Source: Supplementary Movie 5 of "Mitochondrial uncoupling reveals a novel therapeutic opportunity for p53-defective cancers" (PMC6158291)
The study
The authors compare human HCT116 cancer cells with and without p53, and test how they respond to niclosamide, an anti-tapeworm drug already known to carry protons across the mitochondrial membrane.

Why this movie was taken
It is one of a set of live calcium recordings comparing niclosamide, an inactive analog, FCCP (another uncoupler) and the solvent DMSO in both genotypes. By the supplementary list, this one is HCT116 p53+/+ cells given niclosamide; the frames do not name the treatment or genotype, and the main text groups the movies slightly differently. Cells were loaded for 30 min with Fluo-4 AM (green, brighter when cytosolic calcium rises). Per the methods, the compound is added 1 min after imaging starts. Single panel, widefield FITC channel, 37 °C. The printed clock runs from 00:00 to 10:00, apparently min:s; about 301 distinct frames would mean about 2 s each, although the methods say every 10 s. Scale bar 20 µm.

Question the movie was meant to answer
Does cytosolic calcium change in these cells after the compound is added, and if so when, in which cells and for how long?

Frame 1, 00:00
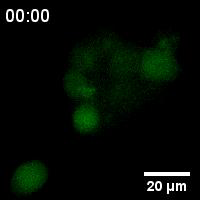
These HCT116 colon cancer cells are at rest, holding cytosolic calcium low, typically near 100 nM in mammalian cells, against a far higher concentration outside. ATP-driven pumps push calcium out across the plasma membrane and into the ER, while mitochondria take it up through a uniporter driven by their membrane potential. A protonophore such as niclosamide should collapse that potential, so mitochondria could release calcium and stop buffering it, and falling ATP could weaken the pumps. Fluo-4, trapped in the cytosol after esterases cleave its AM group, would report either as a brightening.

By the methods the compound comes only at 1 min, so this is the baseline. Most of the cluster is barely above background, as expected for low calcium in flat, adherent cells. Several compact, rounded cells at its edge, and one lone cell apart from it, are moderately brighter. They may have higher resting calcium, but Fluo-4 is not ratiometric, and in widefield a thicker or better-loaded cell also looks brighter; some may be loosely attached or stressed. A small bright patch beside one edge cell could be a cell fragment or dye in a compartment. Each cell's later change must therefore be judged against its own starting level.

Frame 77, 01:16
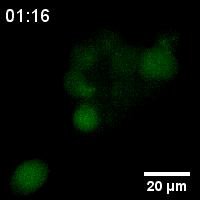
The cells are holding cytosolic calcium low: pumping out of the cytosol still matches leak into it, with no spike, oscillation or wave spreading between neighbours. Fluo-4 is steady in the lone cell for the first minute, while several cells of the cluster, flat and rounded, sag by roughly 10-15%. The small bright patch beside the edge cell dims by a similar fraction. Bleaching could cause this, but the lone cell's steadiness means uniform bleaching is not the whole story; calcium in the cluster may also be settling.

This gives a quiet baseline and shows that the rounded cells were not caught in a brief calcium transient. Their extra brightness is stable enough to fit thickness or dye loading, though a sustained higher resting calcium remains possible.

If the compound went in at 1 min, the cells have had only about 16 s of exposure. The lone cell may be edging up by a few per cent in the last seconds, too little to call a response yet. The drug may still be mixing and entering membranes, or mitochondria may already be depolarising without a clear calcium rise, since resting mitochondria usually hold little free calcium and pumps could clear a small release.

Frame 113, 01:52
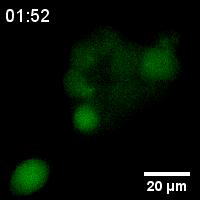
Calcium is starting to rise in the cytosol, in two steps. From about 01:18 to 01:28 Fluo-4 brightens slightly in nearly every cell at once, then partly falls back by 01:34 in the large rounded cell and several others, while the lone cell and the round cell at the lower edge keep their gain. This may be a brief response to the addition itself or an optical shift; the paper's solvent movie shows a similar brief brightening at about 01:20, so it need not be the drug.

From about 01:44 a steeper climb follows, so entry or release now outpaces removal. The lone cell leads, gaining about a third between 01:40 and 01:52, and the round lower-edge cell starts with it. The flat, near-edge and large rounded cells are also rising, by about 20-30%, whereas the small bright patch scarcely changes, so brighter illumination alone is unlikely.

The lone cell has no neighbours in view, so its rise does not need signals through cell contacts. Its whole body brightens together, and the ramp looks unlike a sharp spike. This fits a protonophore gradually depolarising mitochondria, which would release calcium or stop buffering it, but ER leak or entry from outside could contribute, and Fluo-4 cannot identify the source.

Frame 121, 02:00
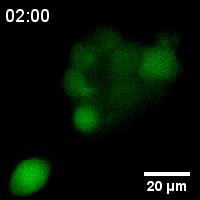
Calcium is still accumulating in the cytosol, and the response now includes the flat cells and the large rounded cell. Fluo-4 rises by about 40-50% in the lone cell, the flat cells and the near-edge cell over these 8 s, and by a third in the large rounded cell, so that cell is a clear responder.

The round cell at the cluster's lower edge, which began to rise with the lone cell, gains only about a tenth, and its contrast over its surroundings is levelling off. It started early but is taking on a smaller load. Such unequal gains are not just brighter illumination.

The flat cells rise together, with no front crossing them, a few seconds behind the lone cell. The cells nearest the lone cell lead slightly, which could mean that the drug reaches that side first. Separate responses to a shared exposure explain this without a signal between neighbours, although such a signal within the cluster is not excluded.

A climb lasting over 10 s without decay suggests continued release or entry, or weakened removal. Uncoupled mitochondria could cause this, but the source remains unidentified. The delays probably reflect drug arrival, uptake or calcium buffering.

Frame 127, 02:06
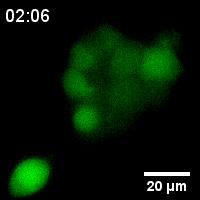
Calcium is now accumulating in almost every cell, so entry and release still exceed removal across the group. Fluo-4 climbs over these 6 s by a quarter in the lone cell, which stays the brightest, and by more than a third in the flat and near-edge cells. The large rounded cell on the far side also gains a quarter, continuing a rise that it began at about the same time as the flat cells. Its small neighbour is only now starting, so that cell is the late responder.

The round cell at the lower edge gains about a tenth, much of it probably scattered light from the flat cells rising beside and beneath it, because its contrast over its surroundings is nearly level. After an early start it may have taken up less drug, buffered calcium better, or had little stored calcium to release; the movie cannot separate these. The small bright patch gains less than the adjacent edge cell, which now nearly matches it. This fits a fragment or a closed compartment overlain by blurred light better than cytosol continuous with that cell.

Slightly staggered starts followed by smooth ramps fit a drug acting on each cell separately, probably by progressive loss of mitochondrial buffering or weakening of the pumps. No cell shows recovery yet.

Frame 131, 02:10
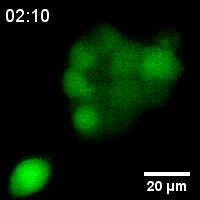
Calcium keeps accumulating, and the flat cells of the cluster are now gaining faster than the lone or large rounded cells relative to their faint start. Fluo-4 brightens by about a quarter across them over these 4 s, so cells that were barely visible, including those below the large rounded cell, now stand out. They rise broadly together with no front moving between neighbours, which again favours a shared exposure over a relayed signal. The near-edge cells gain just as fast.

The lone cell still climbs, but its centre is nearing the top of the display range and its gain has slowed to about a tenth. The large rounded cell gains a little more than that, its small neighbour about a fifth, and the round cell at the lower edge least of all.

The middle of the cluster stays dim, probably a thin or poorly loaded region or a gap between cells, although it brightens in proportion to its surroundings, as blurred light would.

Calcium clearance has not caught up in the rising cells. That would fit uncoupled mitochondria failing to buffer calcium and pumps short of ATP, but continued ER release or entry from outside would look the same.

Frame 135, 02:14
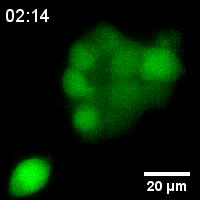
Calcium is still accumulating in most cells, with removal not yet catching up. The flat cells of the cluster gain about a fifth in Fluo-4 over these 4 s, the large rounded cell on the far side gains 15%, and its small neighbour keeps pace with the flat cells. The lone cell gains only about 5%, with few points at the display limit, so its rise is probably slowing. The round cell at the lower edge gains about as little, and light from its rising neighbours may account for that. The dim middle also lightens, perhaps only from blurred light.

The flat cells have now climbed for about 25 s without a peak. In many cells, a burst of ER release through IP3 receptors peaks within seconds, so this ramp looks more like a lasting imbalance. Mitochondria can supply some of it: in heart cells FCCP raised cytosolic calcium even after ER-type stores were emptied and outside calcium removed (PMC3857829). Because resting mitochondria usually hold little calcium, ER leak or outside entry probably adds. A protonophore can also acidify cytosol, but acidity generally weakens Fluo-4's calcium binding, so that would tend to mask a rise rather than mimic one.

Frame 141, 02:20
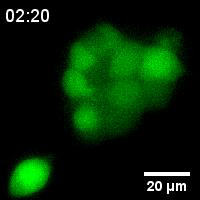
Calcium is still building up in the cytosol of the flat cells, about 80 s after the stated addition, and removal has not caught up. Fluo-4 rises by about a fifth over these 6 s, and two flat cells beside the large rounded cell now show distinct rounded centres about 12 µm across. These are probably nuclei with the thick cytoplasm around them: calcium and some dye pass through nuclear pores, so the nuclear region can brighten along with the cytosol. Greater thickness alone could also make the centres stand out, so they are not evidence of local release there.

The large rounded cell gains a further 15%, and its small neighbour a quarter, while the round cell at the lower edge gains only a few per cent. The lone cell's saturated core widens slightly, suggesting its calcium has not yet begun to fall.

The middle stays darkest but brightens in step with its neighbours, which fits a gap or poorly loaded region receiving mainly blurred light. With flat cells now rising for about half a minute, a sustained imbalance remains more likely than a brief release.

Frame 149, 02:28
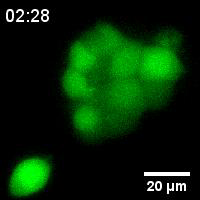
Cytosolic calcium is still climbing in most cells, nearly 90 s after the stated addition, but the earliest responders are topping out. Fluo-4 rises by about 15-20% over these 8 s in the flat cells, including the one at the cluster's upper tip, and the large rounded cell gains a tenth. In the lone cell the rise has slowed to a few per cent; only a small part of it is at the display limit, so this is probably a real approach to its peak. The round cell at the lower edge, which started with it, has stopped rising. The large cell's small neighbour, the last to start, still gains a fifth.

The cells keep their outlines and their dye, with no visible swelling or blebbing, so gross membrane rupture is an unlikely cause; a ruptured cell would be expected to lose Fluo-4. Calcium is more likely rising inside intact cells, through regulated channels, store leak or impaired removal.

Pump failure need not be complete. Uncoupled mitochondria can run ATP synthase backwards and consume ATP, but glycolysis, often strong in cancer cells, could keep the pumps partly supplied. That would probably favour a gradual climb like this one, though ATP is not measured here.

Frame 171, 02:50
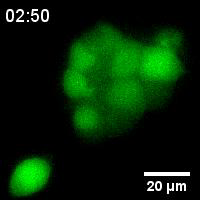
Cytosolic calcium has peaked in most cells and is now falling, so removal exceeds entry and release. The lone cell turned over near the start of this interval, the flat and near-edge cells at about 02:32-02:38, and the large rounded cell at about 02:40. By 02:50 Fluo-4 has dropped most in the upper near-edge cell and the cell at the cluster's upper tip, and by about a tenth from peak in the lone cell and the two flat cells with distinct centres. The round cell at the lower edge falls too, while the large rounded cell is only just past its peak. Its small neighbour is the exception, still brightening by a quarter.

Bleaching or focus drift could contribute, but one cell rising while others fall at different rates favours real differences in calcium handling.

Pumps in the declining cells therefore probably still have enough ATP to work. In pancreatic cancer cells the protonophore CCCP left plasma-membrane calcium pumping intact, whereas blocking glycolysis impaired it (PMC3861649), so progressive pump failure looks less likely. A finite mitochondrial or ER release running down, or calcium-activated pumping catching up, would fit. Calcium remains several-fold above baseline in the flat cells about a minute after the rise began, so recovery has only begun.

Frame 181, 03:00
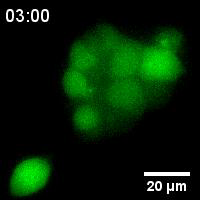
Removal of calcium from the cytosol now exceeds entry and release in all but one cell, about two minutes after the stated addition. Over these 10 s Fluo-4 fades by about a tenth in the two flat cells with distinct centres, in the lone cell and in the round cell at the lower edge, and by about a fifth or more in the upper near-edge cell and the cell at the upper tip. The large rounded cell, which peaked later, loses about 5%, while its small neighbour has levelled off at several times its starting brightness without falling. Bleaching alone fits such unequal changes poorly.

The fall is as smooth as the rise, with no oscillation or wave, which suggests each cell is slowly clearing its own load. If mitochondria are uncoupled they can take up little calcium, so plasma-membrane and ER pumps probably do most of this work. Cytosolic acidification by a protonophore could also weaken Fluo-4's calcium binding and exaggerate the apparent recovery. The flat cells remain well above their faint baseline, so recovery is still partial.

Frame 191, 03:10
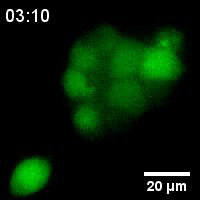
Calcium clearance continues in nearly every cell, with removal exceeding entry and release. Over these 10 s Fluo-4 falls by just under a tenth in the lone cell, the large rounded cell and the round cell at the lower edge, and by about 13-20% in the flat cells and the upper near-edge cell. The lone cell is well below the display limit and has been falling since soon after its peak, so its decline is a real change in signal rather than a display effect. The flat cells are now clearing faster than the strongest responders, which may carry larger loads or pump less well for their volume.

The large cell's smaller neighbour does not join in: its whole body stays several times brighter than at the start, with a small bright spot beside the large cell. This argues against bleaching or weaker illumination as the whole cause of the dimming elsewhere. The cell may be failing to clear its calcium, or may have rounded up or moved into focus; the spot could be dye in a compartment.

The flat cells still sit above baseline, so export and ER uptake are probably working, but slowly.

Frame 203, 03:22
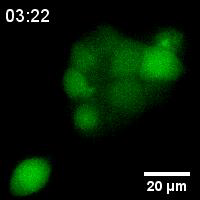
Calcium clearance continues, and the flat cells are moving back toward their faint baseline faster than the strongest responders. Fluo-4 fades smoothly over these 12 s by nearly a fifth in the two flat cells beside the large rounded cell and in the upper near-edge cell, with no rebound. Their rounded centres become less distinct as the whole cells dim, which fits nuclear calcium falling along with cytosolic calcium through the nuclear pores. The lone cell and the large rounded cell fall by just under a tenth, as does the round cell at the lower edge. The large cell's small neighbour, with its bright spot, stays level.

If niclosamide is present, it has presumably not been washed out, so recovery during exposure would suggest a limited released store or a temporary influx rather than lasting pump failure. The pumps probably still have enough ATP, but the movie cannot separate export from ER refilling. The slower cells may carry larger loads, clear calcium less well, or have dye nearer saturation, which would make a real fall look small.

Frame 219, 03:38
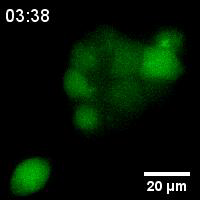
Calcium clearance continues across the cluster and the lone cell, with removal keeping a lead over entry and release. Fluo-4 fades over these 16 s by 20-25% in the two flat cells beside the large rounded cell, whose outlines now merge into the dim middle. The lone cell dims evenly over its whole body by about 12%, and the large rounded cell by about 9%. The large cell's smaller neighbour does not clearly fade, so bleaching or focus drift is unlikely to explain all the dimming.

The flat cells climbed for roughly 45 s but have been falling for about a minute without a rebound, so clearance is slower than the rise. Slow pumping fits, perhaps with limited ATP or without mitochondrial help, but so does a small continuing leak offsetting strong pumps. No second release is visible, which suggests that the calcium source has largely run down or closed.

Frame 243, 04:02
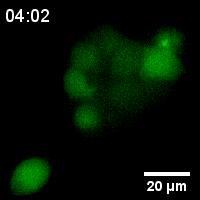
Cytosolic calcium is still falling, about three minutes after the stated addition. Fluo-4 fades by about 15% in the lone cell and the large rounded cell over these 24 s, evenly across each cell body, and by a further 23-30% in the two flat cells, while the upper near-edge cell slows to about a tenth. The flat cells have now lost most of their excess calcium, whereas the large rounded cell still carries nearly half of its peak rise, so it is clearing most slowly of the cells that are recovering.

The round cell at the lower edge dims by about an eighth and reaches its brightness from before the rise. It is the first to complete recovery, which fits its early and small response. Because it ends no lower than it began, dye loss or bleaching need not be large so far, though acid-weakened calcium binding could still add to the fall.

The small neighbour of the large cell and its bright spot hold their raised level. If some of that signal is dye in a compartment, it may bleach or respond differently, so it is a poor control. No rebound or second release is visible.

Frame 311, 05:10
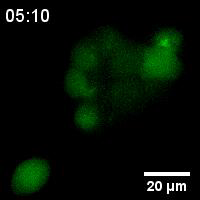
Cytosolic calcium keeps falling slowly, now about four minutes after the stated addition, and most cells appear to be settling back rather than mounting a second response. Over these 68 s Fluo-4 fades by about a fifth in the lone cell and the large rounded cell and by a quarter or more in the flat cells, which now keep only about a tenth of their rise. The cells keep their shapes and contacts, so they recover without visible swelling or blebbing.

The rise was therefore transient, lasting a little over a minute above half-height in the flat cells and longer in the lone and large rounded cells. If niclosamide is still present, ATP supply is probably sufficient for pumps to restore low calcium even without mitochondrial uptake.

The round cell at the lower edge, already back at its starting level, dims by a further eighth to below it. That points to some bleaching or dye loss, so the late decline cannot all be read as clearance. The large cell's small neighbour still holds more than four times its starting signal, with its bright spot persisting; sustained calcium, trapped dye or a change in its shape or focus could explain this.

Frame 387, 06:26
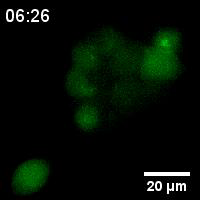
The cells are bringing cytosolic calcium close to a new steady state, more than five minutes after the stated addition, with pumping almost matching leak again. Over these 76 s the flat cells lose about a tenth and stay a little above their faint starting level, while Fluo-4 fades by 10-15% in the lone and large rounded cells and by a fifth in the near-edge cell. No cell shows a second rise, oscillation or wave, so any continuing exposure is not visibly driving new release or entry.

The fading is now hard to divide between clearance and bleaching or dye loss. The round cell at the lower edge and the large cell's small neighbour lose only about 6%, so the larger falls elsewhere probably still include some clearance; the lone and large rounded cells remain well above their starting level.

The small patch beside the near-edge cell stands out again as that cell dims around it, much as at baseline, which supports a fragment or separate compartment. The cells still keep their shape and dye, so membranes probably remain intact, though mitochondria could still be uncoupled without Fluo-4 showing it.

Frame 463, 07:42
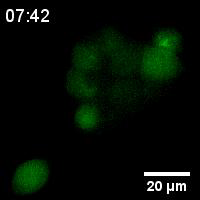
Most cells are holding cytosolic calcium near its new steady level more than six minutes after the stated addition, but the round cell at the lower edge now makes a small second rise. From about 07:10 its Fluo-4 climbs by about 15% over some 30 s, brightest at its centre and without moving or changing sharpness, while every other cell dims. Light scattered from neighbours or a focus shift is therefore unlikely, and a small calcium rise in this one cell is the likeliest reading. So this cell is not unresponsive; its stores or entry routes can still raise calcium. Nothing spreads from it to the cells it touches.

Elsewhere the slow fade goes on: over these 76 s about 5% in the lone cell, under a tenth in the large rounded cell and its small neighbour, and 15-20% in the flat and near-edge cells. This is far slower than the fall soon after the peak, which probably reflected mostly real clearance, with bleaching or dye loss adding a little.

If niclosamide is still present, the cells can apparently keep calcium low during exposure, perhaps with glycolytic ATP supplying the pumps. Stable calcium does not show that mitochondria have repolarised: they could stay uncoupled, with little releasable calcium left.

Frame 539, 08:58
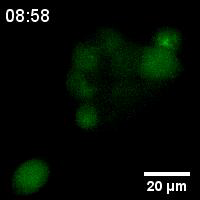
The round cell at the lower edge clears its small second rise while most other cells keep cytosolic calcium low, nearly eight minutes after the stated addition. Its Fluo-4 stays raised until about 08:00, then falls by about a quarter to its lowest level by 08:58. The rise and fall together last roughly a minute and a half and remain confined to this cell, so they look like a single-cell calcium event, whether spontaneous or drug-related. Ending below its pre-event level suggests that it also lost some dye or settled at lower calcium.

The other cells show no large second rise or wave. Over these 76 s the lone cell loses about 3%, the large rounded cell 8% and the faint flat cells 10-20%, while the large cell's small neighbour stays level at over four times its starting signal. The cell at the cluster's upper tip flickers slightly, too little to interpret.

If the drug is still present, pumps appear to match leak, and at least one cell can still raise and clear calcium. Whether the mitochondria are still uncoupled cannot be told from cytosolic calcium alone.

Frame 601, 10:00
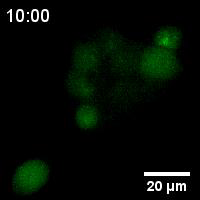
Most cells end the recording with cytosolic calcium low and steady, nine minutes after the stated addition, and no second group-wide rise or wave. Over these 62 s Fluo-4 stays nearly level in the lone cell. The large rounded cell and the faint flat cells lose up to about a tenth, which fits slow bleaching or dye loss. The round cell at the lower edge creeps up again by about a tenth, perhaps another small calcium change.

The bright spot persists and now appears to lie inside the large cell's smaller neighbour, so dye held in one of that cell's compartments is more likely than a loose fragment. The whole of that cell remains more than four times brighter than at the start.

Across the movie, most cells made one slow calcium rise, steepening about 45-50 s after the stated addition, and then largely recovered within minutes. The round cell at the lower edge rose early, weakly and briefly, then had a small event of its own, and the small neighbour never recovered. For the others this fits a limited release or temporary influx that pumps later cleared, probably triggered by the compound. The source, mitochondrial potential and any role of p53 cannot be read from this recording alone.

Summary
These HCT116 cells keep cytosolic calcium low by pumping it into the ER and out of the cell. Mitochondria also take calcium up, but a protonophore should stop that by collapsing their membrane potential. Fluo-4 was low and roughly steady until about 01:16. A slight brightening of nearly all cells followed at 01:18-01:28 and partly reversed. From about 01:44, some 45 s after the stated addition, the lone cell and the round lower-edge cell began a steeper rise; the near-edge, flat and large rounded cells followed within about 10 s, and the large cell's small neighbour last. Each cell brightened over its whole body, with no oscillation; the order leads away from the lone cell's side, which could be drug arrival. The lone cell peaked near 02:28, the flat cells near 02:36 and the large rounded cell near 02:40, at about 3.5 times baseline in the lone and large cells and 5-8 times in the flat ones. They then declined smoothly; by 05:10 the flat cells kept about a tenth of their rise. The fast early fall is probably calcium clearance, whereas the slow late fade may be partly bleaching or dye loss. Cells stayed intact, so pumps probably retained enough ATP; in pancreatic cancer cells, a protonophore did not impair plasma-membrane calcium pumping (PMC3861649). Fluo-4 does not show whether the calcium came from mitochondria, ER or outside.

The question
Largely yes. This movie clearly shows a transient calcium rise in nearly every cell: compare 00:00 with 02:10 and 02:34, then 04:02 and 10:00. It steepens about 45-50 s after the stated addition and stays above half-height for a little over a minute in flat cells, longer in the lone and large rounded cells. The round lower-edge cell starts early but gains much less, and the small neighbour stays raised to the end. The paper's other movies, as named in its list, support a drug effect: in the same genotype FCCP gives a shared rise from about 01:02 that is over by about 04:00, the inactive analog gives only scattered later transients, and DMSO gives a brief brightening near 01:20 and irregular fluctuations but no shared, long rise. The slight 01:18-01:28 brightening may therefore come from the addition itself. The p53-/- niclosamide movie also shows a rise, peaking near 03:08, and a separate study found raised Fluo-4 signal in both genotypes after 16 h of niclosamide (PMC8508655). One field per condition cannot show a p53 difference, and the frames here do not show the addition or name the compound.

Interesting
The small neighbour of the large rounded cell starts last, rises about fivefold by about 03:04 and stays more than four times above its start, while other cells fall back to within about 30% of theirs or below; it also holds a persistent bright spot. It could have failed to clear its calcium, hold dye in a compartment, or have rounded up or moved into focus. I am confident of the lasting brightening, but not its cause; ratiometric Fura-2 with an organelle marker and z-stacks would test this.

Cells start and recover at different times: the lone and lower-edge cells lead by several seconds, the flat cells clear fastest among the strong responders, and the large rounded cell starts with the flat cells but stays high longer. Drug arrival, buffering or pump capacity could differ. I am fairly confident of the order, with few cells; imaging TMRM alongside calcium would show whether depolarisation sets each onset.

The round cell at the lower edge nearly doubles in raw signal, but much of that may be light from its neighbours, and its own gain is probably nearer a third. It then brightens alone by about 15% from 07:10, peaks near 07:48 and falls back by about 08:40. It can therefore still raise calcium, but may have smaller stores, stronger buffering or partly unresponsive dye. I am confident of the late event but less so of the reason for the weak first response; ending with ionomycin, with a viability dye and TMRM, would separate these.

